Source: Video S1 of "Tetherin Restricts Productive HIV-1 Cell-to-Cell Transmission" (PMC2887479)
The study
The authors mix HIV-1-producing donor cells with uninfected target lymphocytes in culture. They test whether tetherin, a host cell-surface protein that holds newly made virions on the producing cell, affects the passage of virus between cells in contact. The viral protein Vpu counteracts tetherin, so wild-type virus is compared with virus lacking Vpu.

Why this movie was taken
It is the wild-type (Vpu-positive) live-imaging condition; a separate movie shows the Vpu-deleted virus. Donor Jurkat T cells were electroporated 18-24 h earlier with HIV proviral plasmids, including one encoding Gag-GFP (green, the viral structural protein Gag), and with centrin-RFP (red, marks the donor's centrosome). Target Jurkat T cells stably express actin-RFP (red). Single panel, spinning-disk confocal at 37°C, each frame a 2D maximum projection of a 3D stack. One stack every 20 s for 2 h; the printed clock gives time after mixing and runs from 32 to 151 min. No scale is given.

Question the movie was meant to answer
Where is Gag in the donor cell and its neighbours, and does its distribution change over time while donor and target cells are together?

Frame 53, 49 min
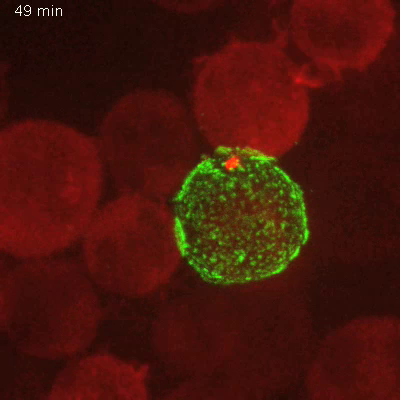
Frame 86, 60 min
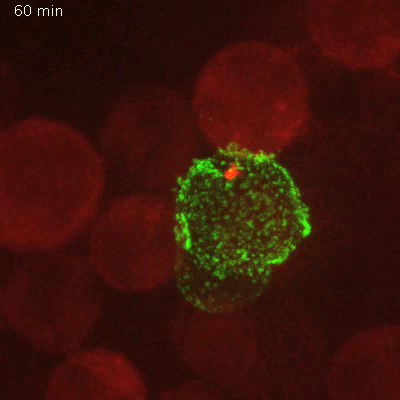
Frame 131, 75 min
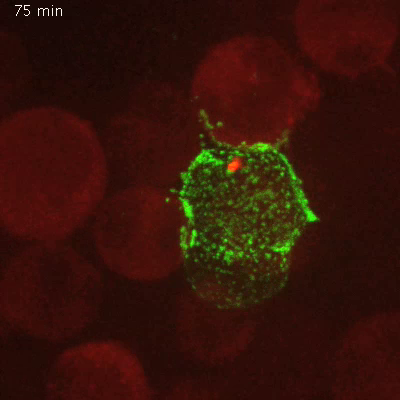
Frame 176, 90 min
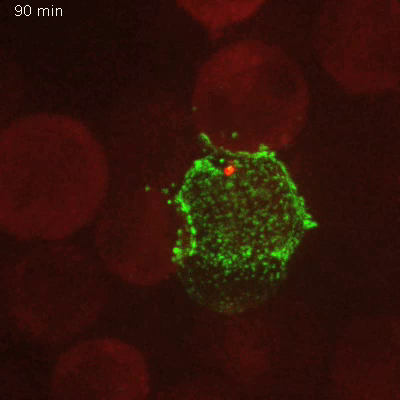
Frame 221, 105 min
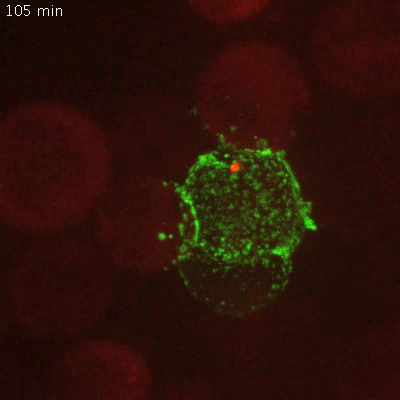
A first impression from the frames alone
The step at about 47 min may be injury or osmotic swelling, not synaptic polarisation, leaving a nearly fixed donor architecture for 100 min. Seen: a round donor enlarges abruptly, its internal Gag haze dims and it becomes angular. A smooth Gag-poor lobe follows within minutes. Afterwards the body outline, upper-left Gag cluster, neck band, centrosome position and lobe stay broadly fixed until the end, while fine processes and puncta at the edges keep moving. Known: sudden swelling followed by a large persistent bleb also occurs in oncotic or pyroptotic cells and in light-stressed cells. Inference: the polarity may be a consequence of one rupture-like or volume event, and some later Gag movement may be driven by targets pulling on a passive donor. Against full lysis: total Gag signal barely changed at the step, and processes form and retract for a long time.

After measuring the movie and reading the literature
HIV donor cell swells suddenly, then freezes
In the paper's one example movie of normal HIV passing between T cells, the single virus-producing cell abruptly enlarges within about 20 seconds at 47 minutes and its internal pattern then stays nearly fixed for 100 minutes, so the virus passage seen there follows what looks like a swelling injury, though cell death was not tested.

What could not be tested comes first. There is one donor, no 3D stack, no viability dye and no light control, so death, leakage, volume and trigger are unproven.

The first reader is right about what happens. In the single donor of Video S1 (1 of 1), projected area rises 16% in one 20-s interval at 47 min, against usual scatter of 0.4%, and nearly 40% in three minutes. Neighbours do not change and all sectors grow. The measurable Video S2 donor (0 of 1) makes no such step by the same radius measure.

Two measurements bear on the cause. Haze between puncta in the core falls to 0.80, 0.66 and 0.59 at frames 48, 49 and 56, near the 0.79, 0.73 and 0.62 expected for a sphere taking up water, with total Gag steady. The wider mid-cell haze falls further, to 0.52-0.56, so dilution is not the whole story. Second, the Gag pattern locks. Correlation over ten minutes is 0.31 before, 0.75 after, and 0.44 in S2. The pattern of frame 200 is recognisable at frame 48 (0.59) but hardly at 47 (0.33), and still at 360 (0.78). Separately tracked blocks scatter by 4.1 px over five minutes before, and 0.8-1.6 px after. Rolling of the earlier round cell may contribute, but the Gag patches at its left and upper edges stayed put. A Gag-poor lobe then appears and has not retracted by the end.

Swelling-type injury is the best reading, about 65%. Spreading is next. Fusion has the right volume and a dimming target crescent, but actin-RFP does not enter the donor and the target disc persists. The centrosome's move to the top contact fits polarisation, so polarisation is not wholly excluded.

My first count of escaped puncta included the lobe and was too high. Corrected, it is 0-0.5 per frame before the step, 1-2.5 soon after and about 13 near the end. Visible passage in this movie therefore almost all follows the event, but gradually. The S2 donor sheds puncta with no step, so the step is not required. Whether targets move the edge processes is untested.

The paper cites this movie for Gag polarisation and subsequent transfer. Fig 3d starts at 50 min, after the step, and shows the lobe at 115 min without comment. Fig S3 shows other cells. Necroptosis of HIV-infected Jurkat cells and ballooning of dying T cells are known. What is left as new is one instance, preceding transfer in one published movie. It does not touch the paper's population measurements.

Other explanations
(1) Flattening or spreading at constant volume, perhaps sliding off the target beneath: about 18%. For: angular outline, a red target under the lower right side, and out-of-focus haze also falls when a cell thins. Against: 20-s speed, growth in all sectors, lobe, and the pattern locking.
(2) Env-driven fusion: about 8%. For: added volume (~0.6 of a donor if spherical) is about one Jurkat cell; the lower crescent of the underlying target dims from about 93 to 79 over frames 49-52, more than most neighbours. Against: red does not enter the donor's red-poor side (69 to 62; centre-minus-side contrast 20.0 before, 20.1 after), the red disc persists beneath, and no wide Gag-free rim sector appears at frames 48-52 (10th-percentile rim 82-94, from 107-111; isolated minima of 18-29 exist before and after alike). Fusion with an unlabelled Jurkat is less well excluded.
(3) Normal polarisation or uropod formation: about 7%. For: the centrosome moves ~20 px up in two frames and stays near the top contact. Against: Gag patches predate the step and the interior locks.
(4) Focus, zoom or splice artefact: about 2%; neighbours unchanged.

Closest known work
Nearest, PMC3979729 (opened): HIV-1 causes necroptosis in infected cells including Jurkat, by flow cytometry at day 4. Same: necrotic death of the infected cell. Different: no single-cell time course and no link to Gag transfer in the passages read.
Nearest in form, PMC7527815 (opened): CARD8 pyroptosis gives uniform ballooning of primary T cells with immediate PI uptake. Different: drug-triggered, resting T cells; Jurkat described as resistant, so that route is unlikely here.
Opened, passages only: PMC8293990 (pyroptotic astrocyte swelling), PMC6334456 (live Env/Gag synapses; cells round up and slow after peak Env), PMC4690882 and PMC6950393 (syncytia), PMC3185721 (imaging review; search empty).
Search result only, not opened: PMC4271767, PMC3236877 (macrophages take up dying infected T cells), PMC12169848, PMC10359095 (CARD8 and HIV protease).
Left as new: one donor in one published synapse movie makes this step before nearly all of its visible transfer.

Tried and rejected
My earlier count of 22-37 outside puncta was inflated by puncta in the dim lobe; replaced by the lobe-excluded count, up to 12.8. The S2 count used the simple mask and another contrast, so only its rise is used, not its size. Rolling of a round donor as the whole cause of pre-step pattern change: not favoured by block tracking (4.1 px scatter, correlation near null), but not excluded, because front and back surfaces overlap in projection. Lag-1 to lag-3 correlations do not separate before from after well. Donor red as a leakage test: unusable, target beneath and colour subsampling. Zoom, splice or display step: neighbours unchanged. Late S2 area jumps: mask errors. 'Conserved total Gag argues against lysis' is weak, since assembled Gag would not leak.

